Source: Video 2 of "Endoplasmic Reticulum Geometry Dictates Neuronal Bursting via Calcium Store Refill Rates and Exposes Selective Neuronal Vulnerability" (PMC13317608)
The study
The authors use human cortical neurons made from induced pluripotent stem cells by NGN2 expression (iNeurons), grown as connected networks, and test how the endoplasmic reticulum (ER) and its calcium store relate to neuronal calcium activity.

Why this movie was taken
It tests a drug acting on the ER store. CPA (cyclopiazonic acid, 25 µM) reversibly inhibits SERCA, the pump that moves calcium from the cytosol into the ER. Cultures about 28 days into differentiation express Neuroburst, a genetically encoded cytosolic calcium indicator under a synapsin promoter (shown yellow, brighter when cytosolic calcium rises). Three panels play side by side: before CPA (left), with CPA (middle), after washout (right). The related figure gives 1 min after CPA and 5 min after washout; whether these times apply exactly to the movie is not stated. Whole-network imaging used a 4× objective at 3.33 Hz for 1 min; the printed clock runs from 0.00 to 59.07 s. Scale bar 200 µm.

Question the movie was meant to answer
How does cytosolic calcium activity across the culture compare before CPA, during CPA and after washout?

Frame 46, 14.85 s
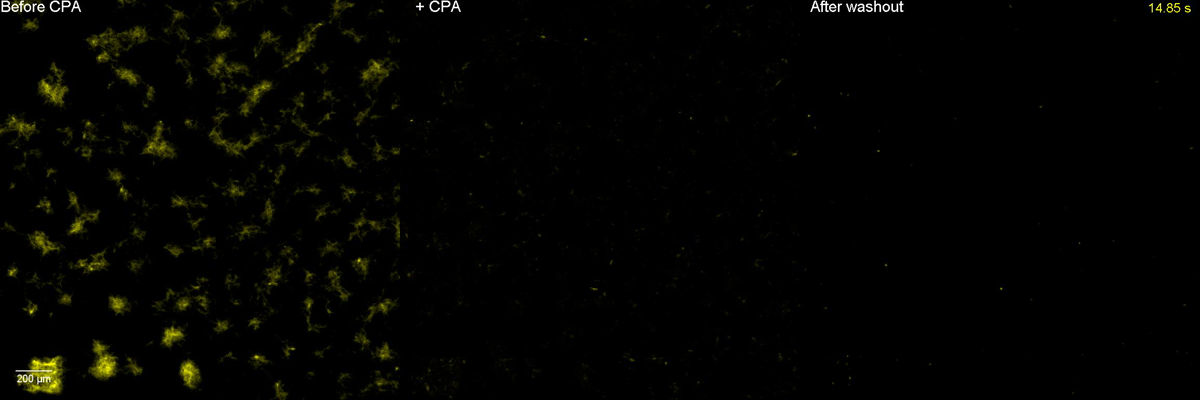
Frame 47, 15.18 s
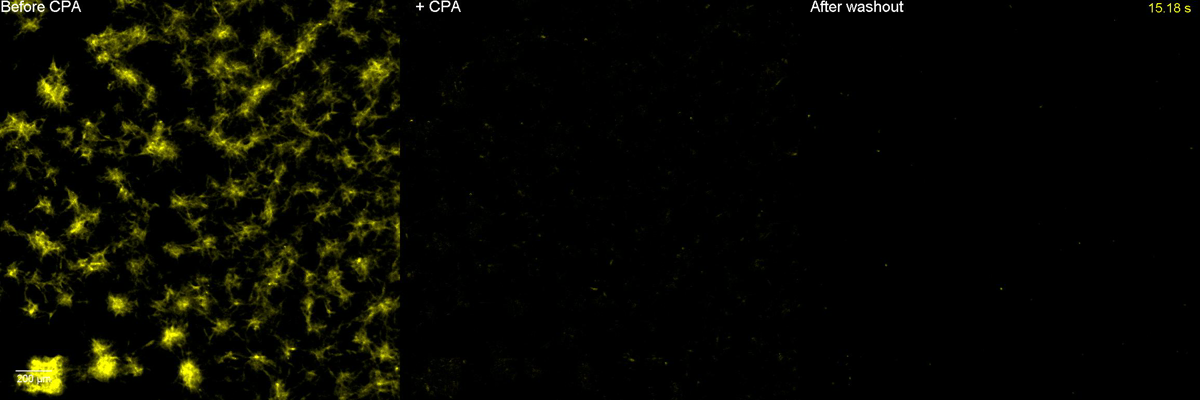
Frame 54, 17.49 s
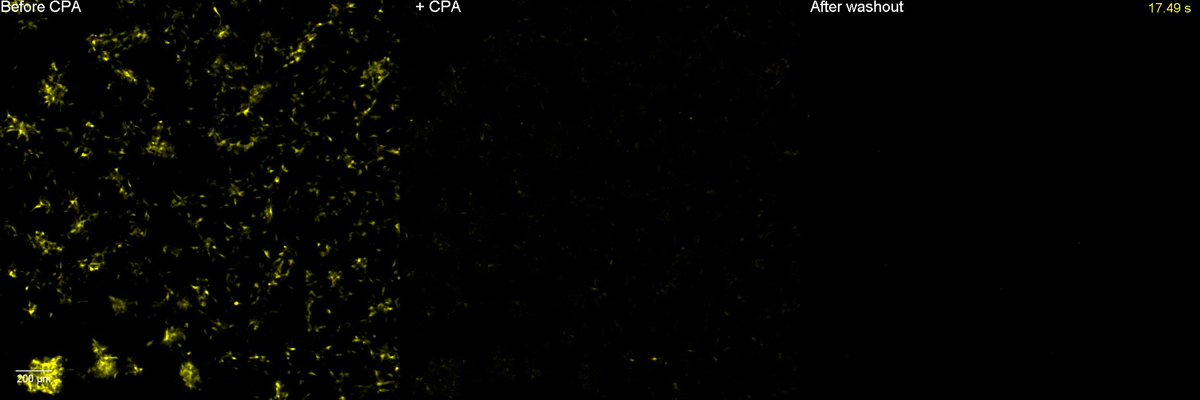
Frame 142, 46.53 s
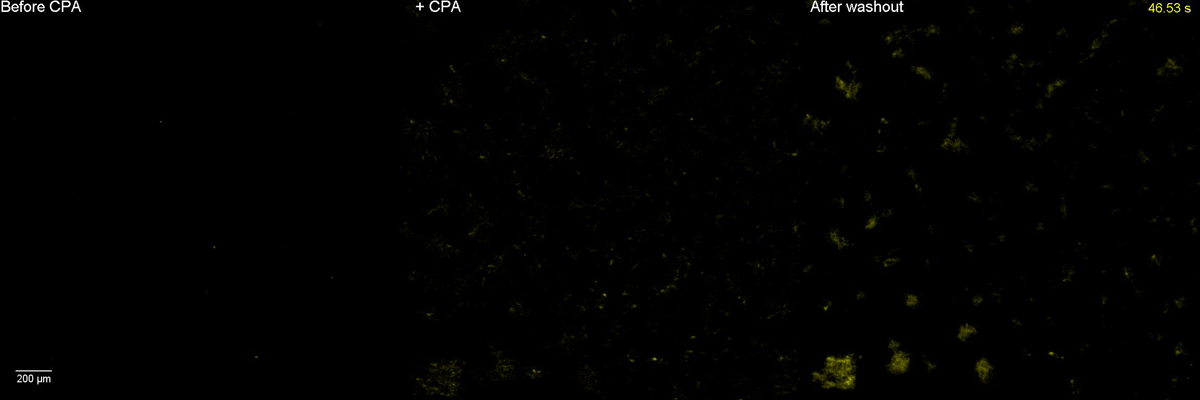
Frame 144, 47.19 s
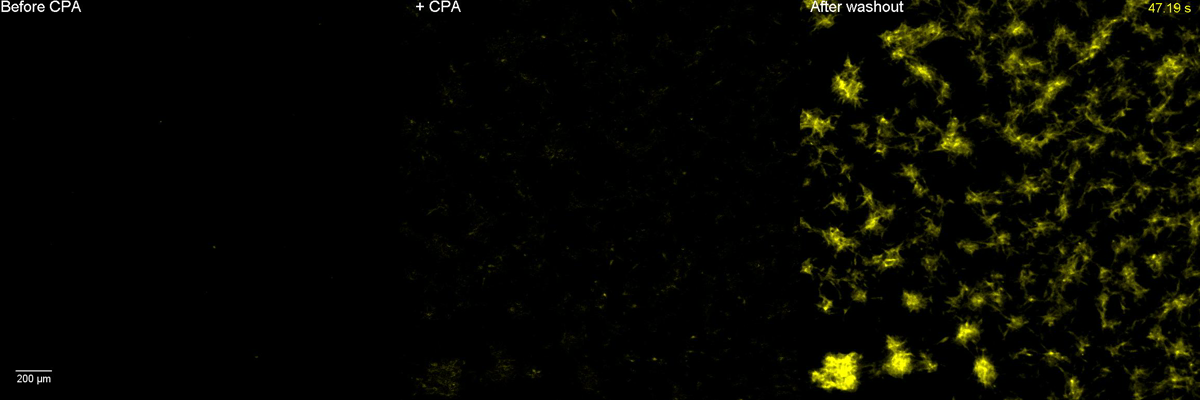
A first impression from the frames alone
The same few somata are the slowest to clear calcium in repeated bursts, before CPA and after washout. Seen: the bright somata left at 14.85 s after washout reappear at matching places at 52.14 s, two bursts later. Their layout also matches the bright somata left in the untreated panel near 20-22 s and 55-57 s, apart from one small constant shift between recordings (matching by eye). Slow clearance is therefore a stable trait of individual cells, not chance variation in one burst, and it survives a round of SERCA inhibition. Inference: these cells may take in more calcium, buffer or export it differently, fire longer, be less mature or stressed, or simply express more indicator. The notes describe lingering cells but do not show that they are the same ones.

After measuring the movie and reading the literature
Same cells stay bright longest after each burst
In one dish of human neurons that fire together, largely the same cell bodies stay bright longest after every burst, before a calcium-pump blocker and after its washout; most of that look can come from brightness and the display cut-off, with a smaller repeatable slowness left over that a second culture did not clearly confirm.

What is missing comes first. The strict test of slow decay did not repeat in the one independent culture that could be tested (Video 5: rho 0.09-0.16, only 3-5 of 21 lingering cells measurable). Tests of cause, namely spikes per cell, a ratiometric sensor and pump or buffer staining, cannot be run on these films.

What is seen: when this culture fires, nearly every cell lights up, and a scatter of bright cell bodies is left as the signal fades. They are largely the same cells. After one constant shift, the 40 brightest late somata overlap in 31-38 of 40 between any two of six bursts, where chance gives three; 26 of 525 are in all six sets, three bursts before CPA and three after washout. Displacing the map removes the match. Video 5 shows the same lingering, 28 and 23 of 40.

Are they slow? The film clips most resting pixels to black and saturates the brightest cells, and lingerers are brighter. Simple normalised decay makes them look twice as slow, but simulated cells sharing one decay and differing only in brightness and resting level give nearly the same overlap and repeatability. The visible effect therefore does not prove slow clearance.

A ratio of successive drops ignores additive offset. By it, lingerers are slower than peak-matched cells in 141 of 156 comparisons, and 19 of 26 are slower in all six bursts; with saturated bursts removed it is 44 of 49, but only one cell can then be followed through all six. Choosing cells by this ratio before CPA, 22 of the slowest 33 are again in the slowest fifth after washout (rho 0.74, n=165). Neighbours do not share it and the simulation does not produce it. Two of the 26 lingerers are below the median, so lingering and slowness are not the same set.

The claim of a stable trait is partly supported in one well: mostly brightness, plus a modest repeatable difference in fall. Return after CPA washout is shown there; calcium clearance is inferred. The link to brightness in CPA is weak by the offset-free measure (rho 0.25 after peak). Longer firing or more sensor would also fit.

The paper draws single-cell traces (Figures 1D and 2I) but, in the text and supplement read, does not follow cells between bursts. Variation among like cells is known (PMC4387530). This is a new case of a known kind, and a caution that late brightness is not decay time. Raw unclipped images would settle much of it.

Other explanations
Display, saturation or brightness alone: about 25%. For: saturation, clipping, simulation, failed strict test in Video 5. Against: Q at matched peak; unsaturated-only comparisons 44 of 49.
If layer 2 is real, its cause is open (shares inside that case):
Indicator amount or sensor saturation, about 35%. For: lingerers are brighter in CPA than peak-matched cells (9.2 vs 6.7, p=6e-4). Against: Q follows peak only weakly (rho 0.11-0.33). Needs a ratiometric sensor; cannot be run here.
Longer firing, about 30%. For: peak 0.2-0.9 frame later, onset 0.2-0.4 frame earlier. Needs spikes per cell; cannot be run here.
Pumps, exchangers or buffers, about 35%. No direct evidence. The link of slow fall to CPA brightness is weak once offset is removed: Q rho 0.30, 0.25 after peak, n=205, and the fitted decay gives only -0.01 to 0.22, against 0.41 by the offset-sensitive measure.
Neuropil: minor; annulus subtraction leaves 5.3-6.1 vs 4.2-4.9 frames.
Chance in one burst: excluded in this well.
Stressed or immature cells: cannot tell; 6 of 26 keep a faint signal between bursts.

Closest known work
Nearest opened: PMC4387530, genetically uniform urothelial cells vary in calcium transients, including width and decay. Same: variation among like cells. Differs: not neurons, ATP or scratch stimulus; no same-cell repeat across washout in the passages read. What is left as new here is only that, in one NGN2 neuron well, a cell's fall shape returns in later bursts and after CPA washout.
PMC6422079 (opened): kinetics of the mRuby-based sensor jRCaMP1a (327 ms decay in spines); warns that sensor kinetics matter.
PMC12745381, PMC9887032 (opened in part): human iPSC-neuron activity assays; no stable per-cell decay in the passages read.
PMC8387150 (abstract only): stability of CA3 calcium activity over days, not decay.
PMC6801571, PMC1885971 (abstracts only): extrusion, mitochondria and CPA alter recovery of neuronal calcium; mechanism, not stable differences.
Neurons differing in buffering and extrusion is established knowledge.

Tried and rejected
Fixed-window decay as proof of slow clearance: rejected, the common-decay simulation reproduces it. Video 1 as replicate: same recording. Video 5 as confirmation of slow kinetics: withdrawn after the offset-free test. Strong link to CPA brightness: weakened. Neuropil as main cause: rejected. Spatial cluster: nearest-neighbour distance 43.1 px, random range 30.3-45.2. Exponential-plus-offset fit: same direction (5.0-6.1 vs 3.8-4.3 frames), but decay and offset trade off (across-burst rho 0.38-0.63; tail vs fitted decay near zero, -0.05, in burst 146 and 0.15 in burst 30), so not relied on. One script failed on syntax.

